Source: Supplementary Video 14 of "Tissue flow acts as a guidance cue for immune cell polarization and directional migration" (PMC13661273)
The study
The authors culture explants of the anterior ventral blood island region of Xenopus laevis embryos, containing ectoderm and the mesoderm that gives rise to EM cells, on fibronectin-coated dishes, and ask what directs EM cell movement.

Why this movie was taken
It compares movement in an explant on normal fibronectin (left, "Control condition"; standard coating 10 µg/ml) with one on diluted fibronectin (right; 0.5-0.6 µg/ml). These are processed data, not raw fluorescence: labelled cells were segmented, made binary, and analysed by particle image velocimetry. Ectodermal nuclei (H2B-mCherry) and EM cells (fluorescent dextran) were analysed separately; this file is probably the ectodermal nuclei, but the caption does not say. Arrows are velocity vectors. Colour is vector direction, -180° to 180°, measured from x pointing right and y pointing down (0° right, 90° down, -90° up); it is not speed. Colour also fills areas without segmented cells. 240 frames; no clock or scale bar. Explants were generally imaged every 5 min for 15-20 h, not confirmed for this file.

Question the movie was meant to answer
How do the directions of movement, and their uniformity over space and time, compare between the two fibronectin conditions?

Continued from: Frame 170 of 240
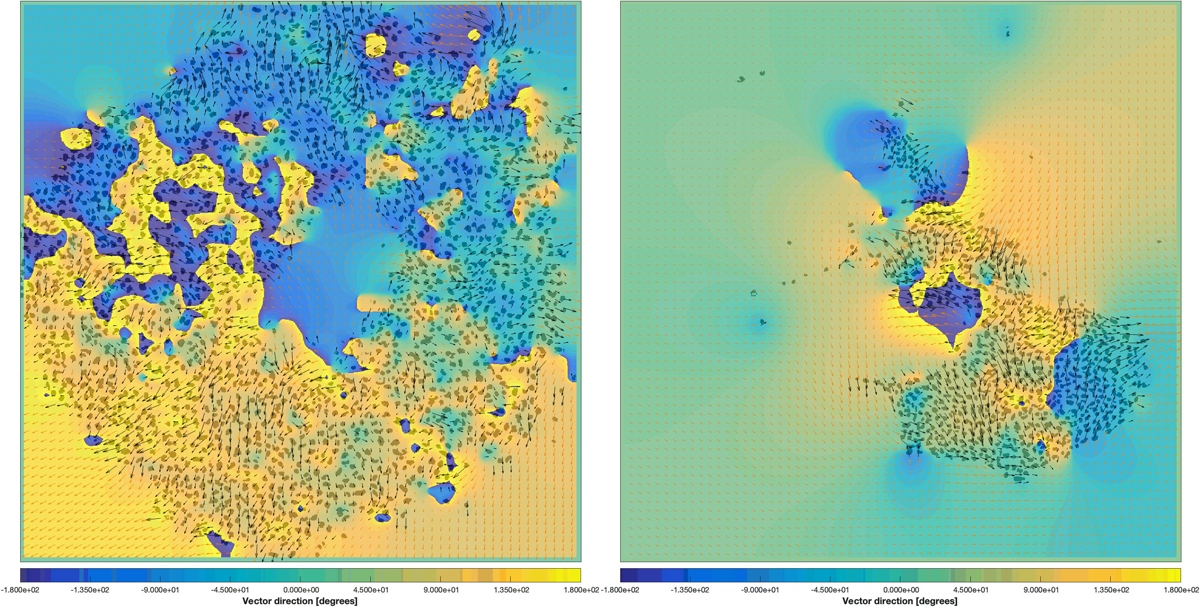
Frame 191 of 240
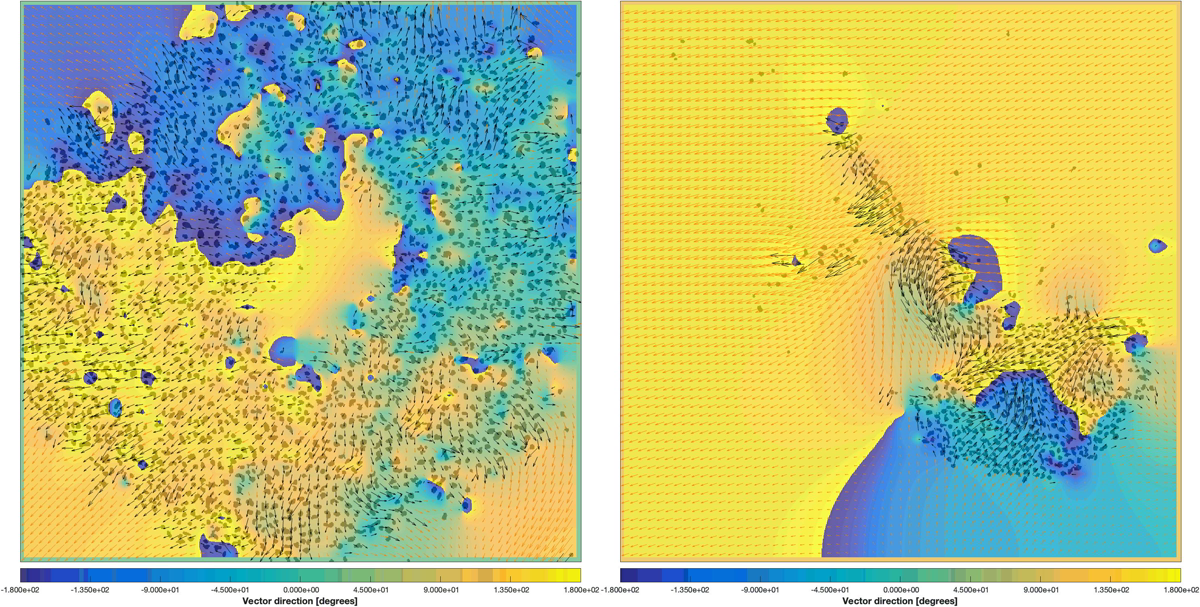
On diluted fibronectin, the explant is being drawn out and gathered in at once. Its upper arm and top projection become a thin diagonal strand, while the lower arc's free end draws back into a compact mass on the lower right. The strand still joins the mass, so it has not split. The strand swings sideways, moving largely down-left near frame 181 and left near frame 184, so its lengthening is not simply cells crawling along it. Much of the mass moves rightward and up at frame 187, but by frame 191 its top moves left and its lower edge inward. This shear fits tissue tension acting through surviving junctions and few anchors. The right flank's upward heading breaks up after about frame 181, weakening my suggestion of firmer grip there.

The control explant stays patchy until about frame 178, then recovers the order it lost near frame 155, sorting into nearly complete radial sectors: up, right, down and left. The upper-left patchwork largely clears, the lower right now moves down or right, and expansion quickens again to just over 0.3% per frame. Alignment and outward speed thus return together, as expected if traction at the edge, now mostly outside the field, draws followers outward.

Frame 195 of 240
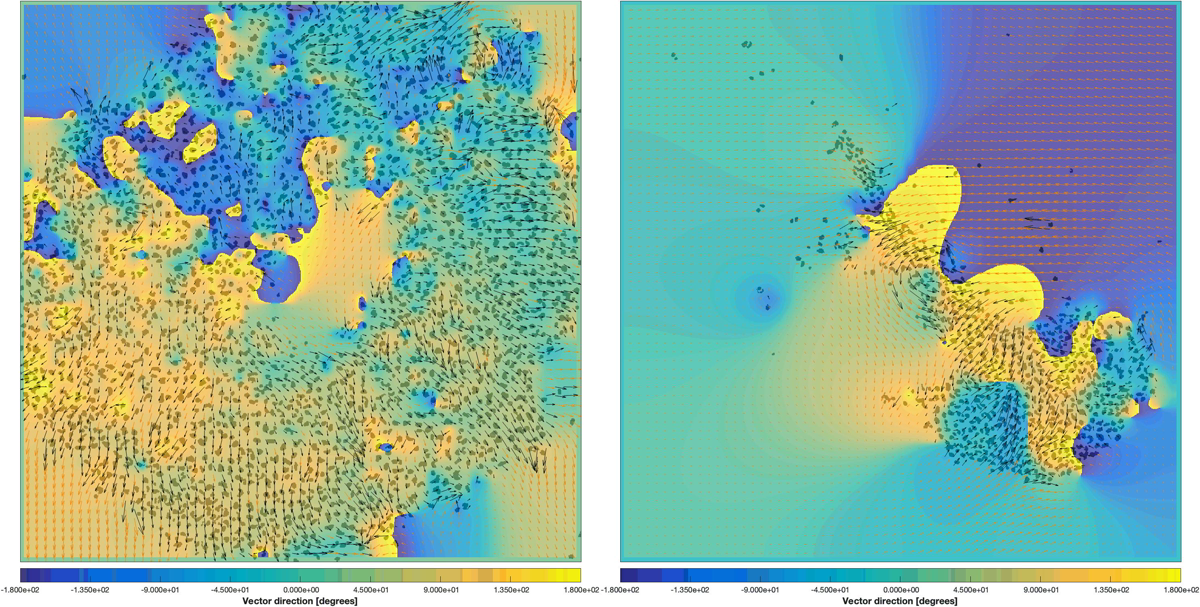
On diluted fibronectin, the explant is now mainly gathering in rather than being drawn out. The lower arc's free end moves rightward into the mass at frames 192–193, leaving a few stragglers on the open flank, while lower strand cells move down or down and right toward the mass. The strand's tip also heads back by frames 194–195 and looks sparser. Tension probably reels in poorly anchored ends. Inside the mass, sharply bounded groups shear past one another: at frame 195 a central band moves down or down-left beside a left-hand block moving up and right. Small detached groups reverse almost every frame, so their headings are unreliable.

The control stays outward through frame 194. At frame 195 its left flank turns mainly downward and its upper left becomes patchy, while the outer right and lower tissue keeps long outward vectors. A small down-right shift of the explant, added to spreading, accounts for about half of the lost order; the rest may be slower, noisier outward motion.

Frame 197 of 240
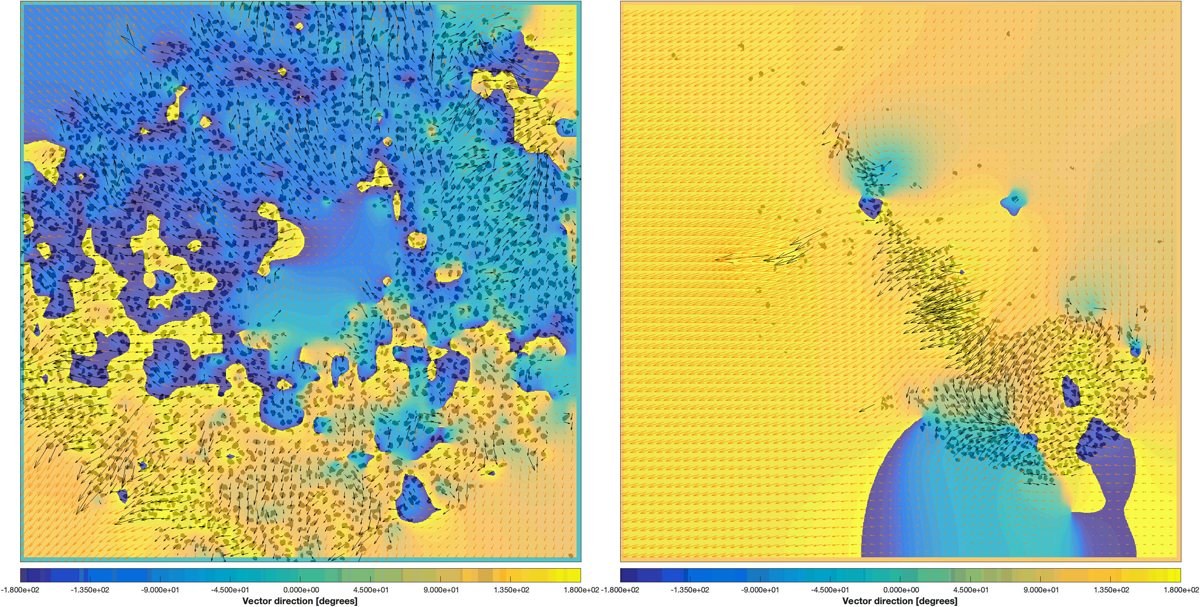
On diluted fibronectin, the shearing groups inside the mass merge into a convergent flow, so the explant is still gathering in. The right flank, partly moving up at frame 195, turns mainly down by frame 196 and down-left or left by frame 197, joining the central band. The lower-left edge keeps moving rightward against it, so drift alone cannot explain this. The strand, heading down-left to down-right at first, swings down-left along its length, with its longest vectors at frame 197 in its middle and lower part. Cells near its tip move little or the other way, as though a flexible cord under tension were moving sideways between points that hold better. Its motion is therefore no longer simple reeling-in toward the mass.

The control explant recovers only part of its radial order within two frames, its left flank turning from downward to leftward and its top upward. The shift at frame 195 has now swung the opposite way, up and left, and by itself this tilts otherwise outward cells, adding upward motion at the centre. Inward patches remain at the upper right and lower right.

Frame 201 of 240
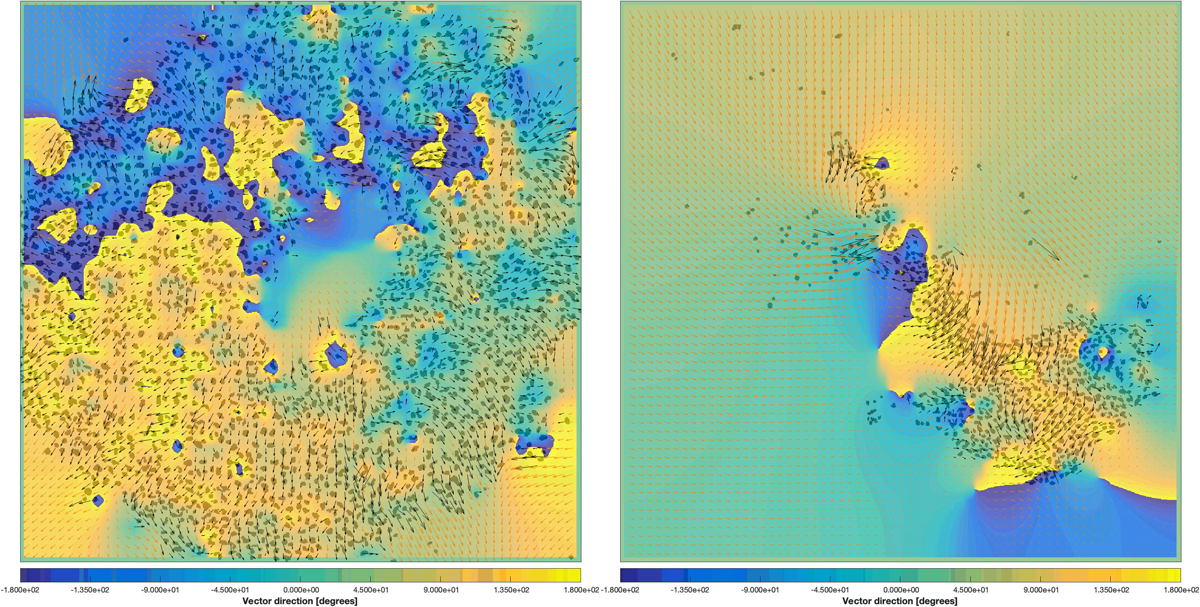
On diluted fibronectin, the convergent flow breaks up within a few frames, so gathering in is intermittent. The right flank, heading down-left at frame 197, turns mainly rightward by frames 199–200 and partly up and right at 201. Most of the lower-left edge meanwhile switches from moving into the mass to moving down-left, leaving only its far end disagreeing. These opposed, outward motions rule out drift alone and probably reflect tension shifting between weak anchors, without much net advance. The strand keeps swinging sideways, but no longer as one: at frame 201 its upper part moves left or up-left, its lower part down-left, and its tip has dropped toward the mass. Local slack or junction strain could explain this.

The control explant remains radial, but downward motion grows. Its left flank turns from left to down-left, its right flank from up-right toward right or down-right, and downward patches enter the still mostly upward top. This organised change fits a downward shift of the explant added to spreading, rather than neighbours uncoupling.

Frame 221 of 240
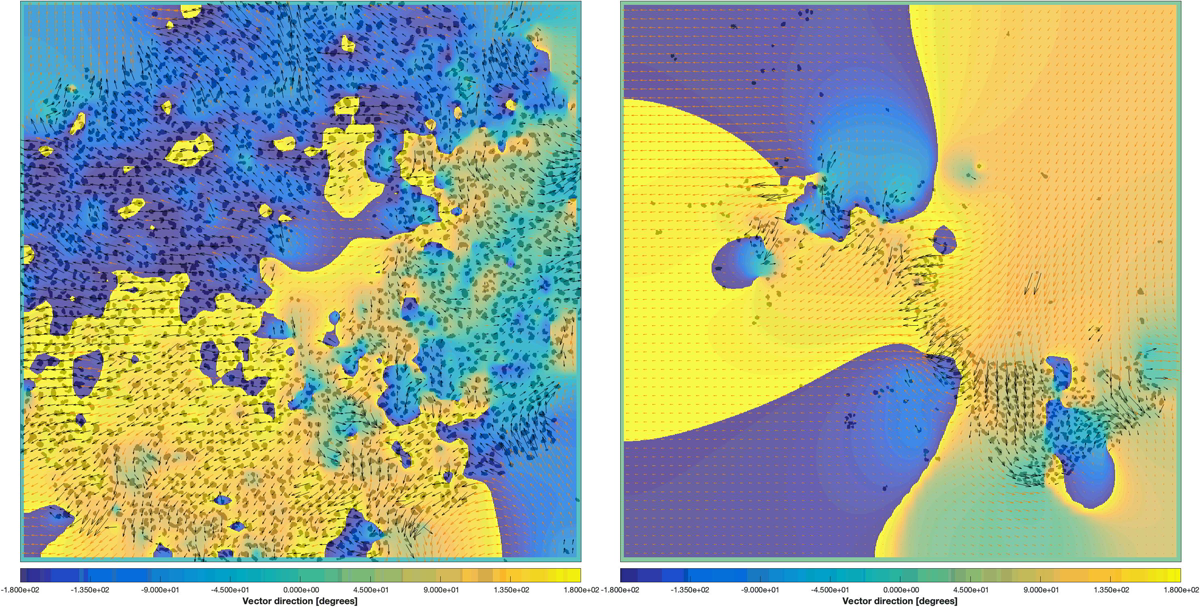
On diluted fibronectin, the explant is giving up spread area and becoming two groups joined by a narrow neck. The diagonal band between the strand and the lower-right mass thins, the strand's upper part comes to lie more sideways, and the lower arc's free end is reduced to stragglers. Motion along the strand keeps switching: its upper part moves down-right while its lower part moves up-left at frame 218, yet most of the strand moves down-left by frame 221. The mass's right flank makes long downward, inward movements at frame 214. Opposed motion rules out drift alone; probably contraction and weak, changing anchors strain the remaining junctions.

The control keeps opposing outward flanks and fills more of its lower-left border. Its left half tilts downward at frame 211, then swings leftward, while by frame 221 the lower right turns up and right and the inner lower tissue is patchy. The growing downward motion I noted was therefore transient, probably a whole-piece shift superimposed on spreading.

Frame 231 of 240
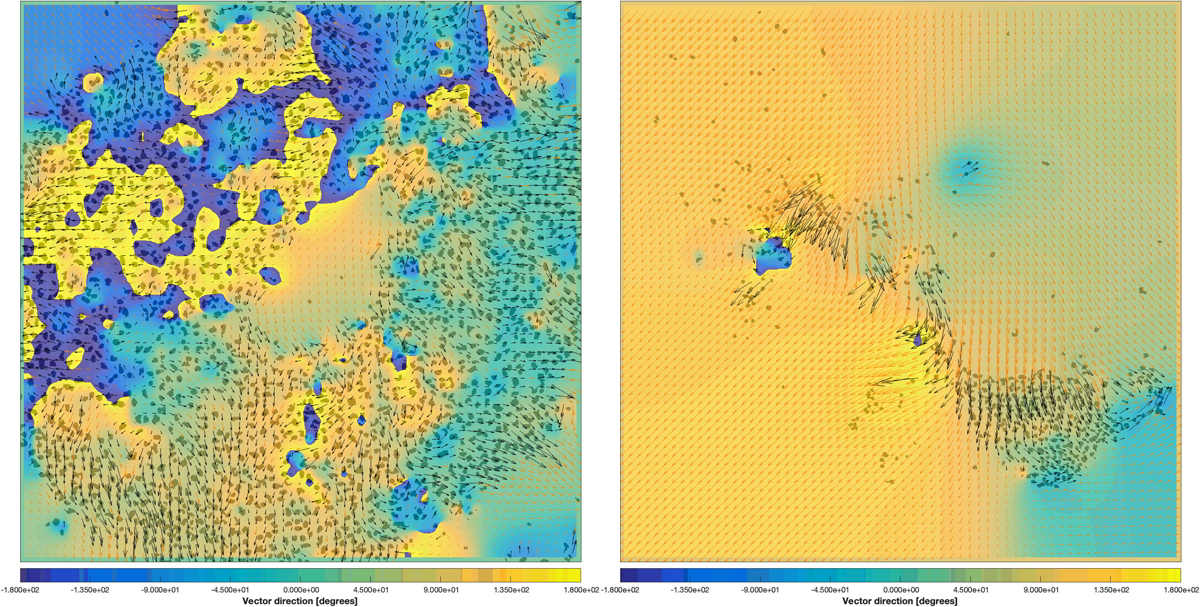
On diluted fibronectin, the two groups now pull against each other across the neck, without regaining spread area. At frame 224 the left part of the lower-right mass moves up-left while its right part moves mostly rightward. By frames 228–229 the lower strand and neck move left or up-left, whereas much of the mass moves right or down-right. By frame 231 the pattern changes again: the upper strand moves down-left or down and most of the mass moves down. The strand now looks like a chain of small clusters, still linked to the mass by few cells. Tension transmitted through a few stretched junctions, with changing anchors at either end, is probable, though sparse labelling could exaggerate the gaps. Scattered cells on the open flank still reverse between frames.

The control explant stays spread but loses order. It tilts downward at frame 228, then a large inner lower patch turns up-left at frame 229, but this largely clears by frame 231, when lower cells move down and right-hand cells right. Part of the top turns inward at frames 230–231. Whole-piece shifts explain some of the tilt at 228 but little of the disorder at 230–231, when expansion is slow, near 0.24% per frame, so followers are probably poorly aligned as outward motion weakens.

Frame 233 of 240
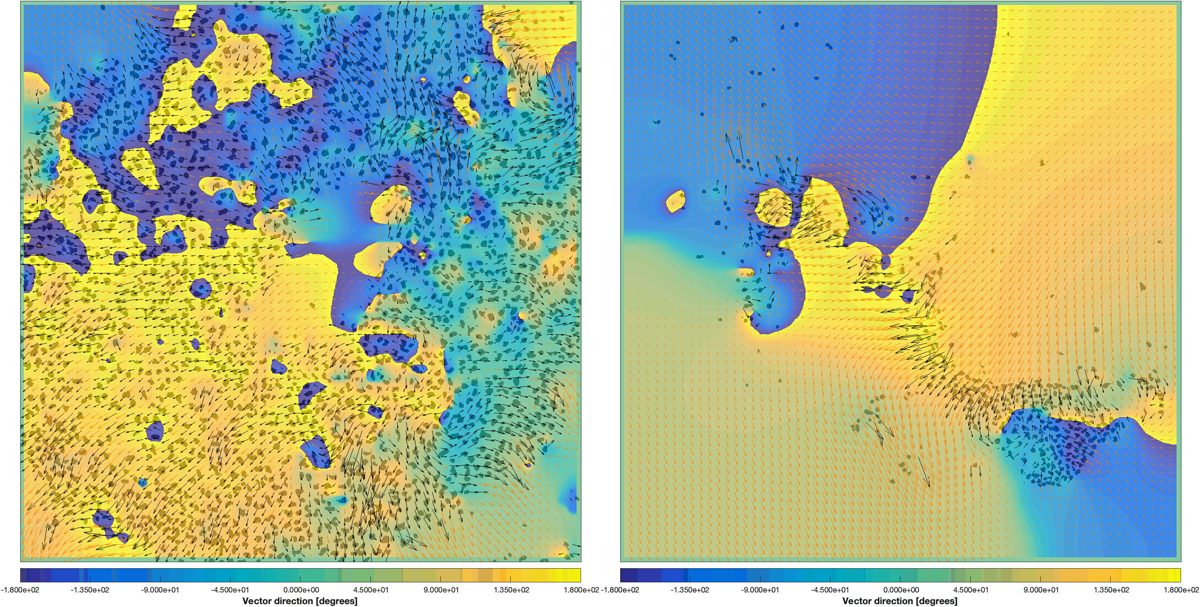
On diluted fibronectin, the lower-right mass stops moving as one piece and its edges converge. Its upper edge still moves down or down-left, but its lower lobe, largely rightward at frame 231, turns up and left, into the mass, by frame 233. Drift cannot make opposite edges approach each other, so this is probably contraction around a few weak anchors. The strand also loses its shared down-left heading. Its tip cells swing up or up-left at frame 232 while its middle still moves downward. By frame 233 the middle and neck go left or down-left, and one small cluster goes up-left. Each cluster therefore seems coupled internally but only loosely to the next. Three frames add no clear spread area, and vectors from so few cells are noisy.

The control explant restores clearer radial sectors: the lower left turns from down toward left and down-left, the right flank moves right or up-right, and the inward patch at the top shrinks. That quick recovery supports my reading of the frame-231 disorder as a passing lapse, perhaps with a small whole-piece shift.

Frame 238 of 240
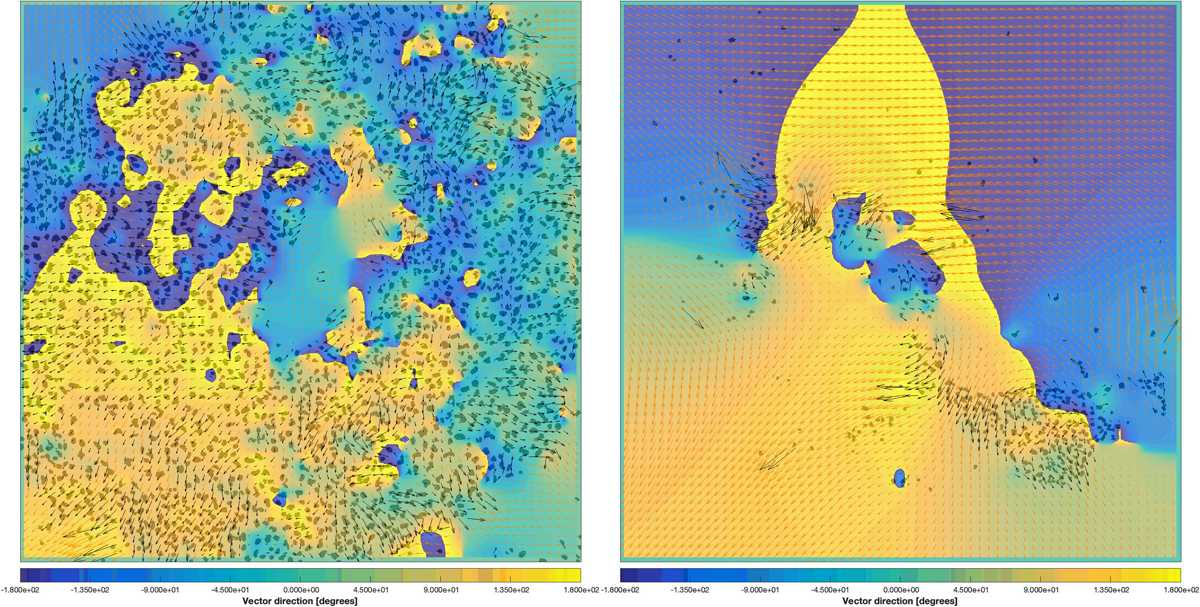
On diluted fibronectin, the convergence of the lower-right mass is short-lived, and its parts begin to pull away from one another. The lower lobe, moving inward at frame 233, turns mainly rightward by frame 235 and down or down-right by frame 238, while the right flank then moves upward and the upper edge stays largely down-left. The contraction I inferred was therefore a transient phase at most. The lower strand holds a down-left heading through frame 237, then moves more directly left, as a cluster higher up swings upward and the upper arm moves down. Such segment-by-segment opposition, with no clear gain in area, fits weak anchors and strained junctions between clusters, although few cells make these vectors noisy. Stragglers keep changing heading.

The control explant is clearly radial at frame 235. By frames 237–238 an inner upper-left patch turns down or down-left and the lower-left tissue tilts downward, yet most of the outer tissue still moves outward. Disorder among followers again leaves the spread intact.

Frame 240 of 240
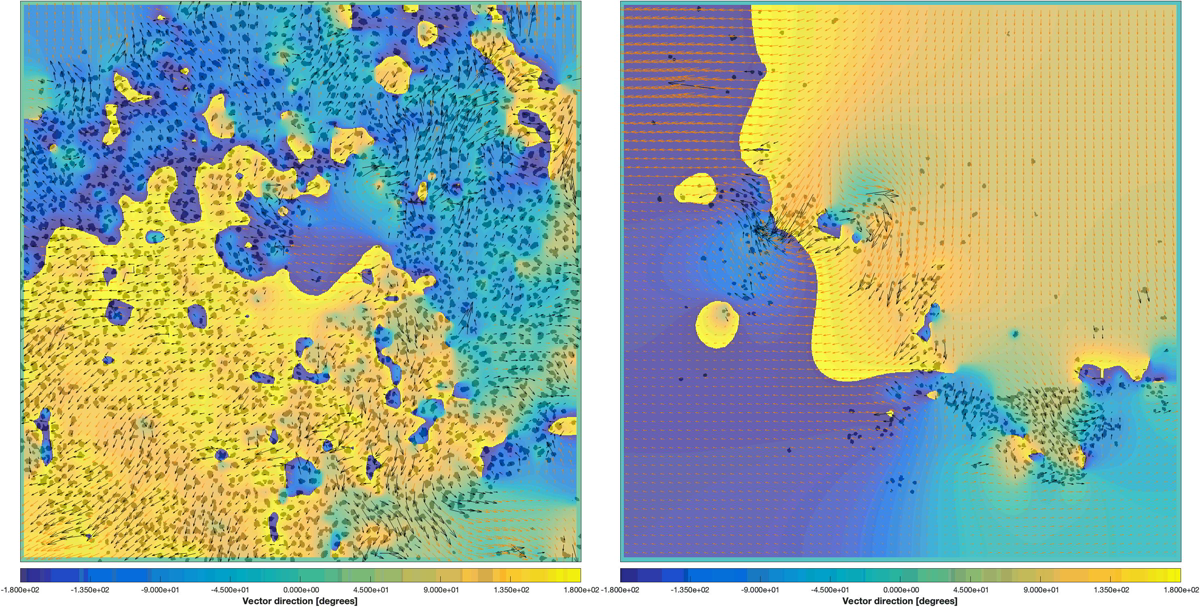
On diluted fibronectin, the explant ends as a loose chain of clusters and a small mass still changing direction. At frame 239 much of the upper strand moves down while its tip cells move up-left. By frame 240 most of the strand moves down-left, but one cluster turns right. Inside the mass, the left part goes from down to up-right, toward the centre, as central cells still move down and right-edge cells up, so the pulling-apart at frame 238 was brief. Weak, short-lived anchors probably leave tension and neighbour coupling to set these local headings.

The control explant tilts down-right at frame 239, then partly regains broad up, left, down-left and up-right sectors, although an inward patch remains at the upper right. A whole-piece shift is too small to explain this lapse; outward motion is slow, so followers are probably only weakly aligned.

Overall, control cells kept a largely outward order, tightest before frame 51 and looser, with repeated lapses, afterwards, whereas on diluted fibronectin the shared outward order failed and spreading gave way to retraction, although neighbours still moved together. Sparse cells and one explant per condition limit this comparison.

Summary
In adherent tissues generally, cells gripping fibronectin through integrins pull outward at a free edge, and junctions pass that pull to followers. The control explant behaved this way. Its ring of tracked cells, probably ectodermal nuclei, moved outward from frame 1 and filled much of the field by frame 201. Its outward alignment (1 is perfectly outward) was about 0.8–0.9 until frame 51; expansion then halved, to about 0.3% per frame, and alignment stayed near 0.7, with lapses to about 0.5 near frames 157 and 230. The loss from frame 155 took until about 180 to recover; brief whole-piece shifts explain part of frames 195, 211 and 220.

On diluted fibronectin, movement also began mostly outward and covered area rose until about frame 79. The upper arc's free end turned inward from about frame 62, almost the whole arc by 84, and the lower arc's end drew back from about frame 133. By the end a loose chain of clusters and a small mass covered roughly a third of the peak area. Weak anchorage yielding to tissue tension probably explains this. If frames are 5 min apart, as in a companion movie with a clock, outward advance failed after about 5–7 h.

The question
The movie answers partly: the contrast is clear, but its generality and cause are not established. Control directions formed broad outward sectors, opposite on opposite flanks, throughout (frames 1, 149, 191, 235), with disagreement mainly on the lower right and among inner cells. On diluted fibronectin, outward alignment fell from about 0.6–0.7 in the first 45 frames to about 0.3 by frame 91 and near 0.1 at frame 149. Neighbours were about equally aligned in both explants (roughly 0.8), and headings at one place lasted about equally long between frames 50 and 180, turning over faster on diluted fibronectin only later. Fibronectin level therefore appears to affect whether the whole tissue shares and keeps an outward direction more than whether neighbours agree. Limits are one explant each, sparse cells on diluted fibronectin, and uncertainty over which cells were analysed. Direction in cell-free areas is not evidence, and control tissue reaches the top edge of the field by about frame 101 and all four edges by about 170, so its true rim is then mostly unseen.

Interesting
1. The diluted-fibronectin explant spread, then retracted from a free end. In epithelial spheroids, spreading is described as active wetting, set by competition between traction and contractile intercellular stress [PMC11908352]; this retraction may be the reverse. I am fairly sure of the retraction but not its cause; cell loss or leaving focus could contribute. Two specks that stay put make a shifting dish unlikely. Inhibiting myosin or grading fibronectin, with traction microscopy, would test whether the balance sets its onset.

2. Groups on diluted fibronectin still turned together (frames 160–163, 170), so junctional coupling may survive while shared outward guidance fails. Confidence is moderate, since PIV smooths neighbouring vectors. Tracking single nuclei, measuring correlation length and weakening cadherin adhesion would test this.

3. Control order and expansion fell together at frames 51–55 and 150–157 and recovered together by about 185. Outward traction at the edge may keep followers aligned. Confidence is low, because slower motion alone makes directions noisier. Measuring traction with fixed substrate beads, then ablating part of the rim, would show whether followers behind it lose direction.

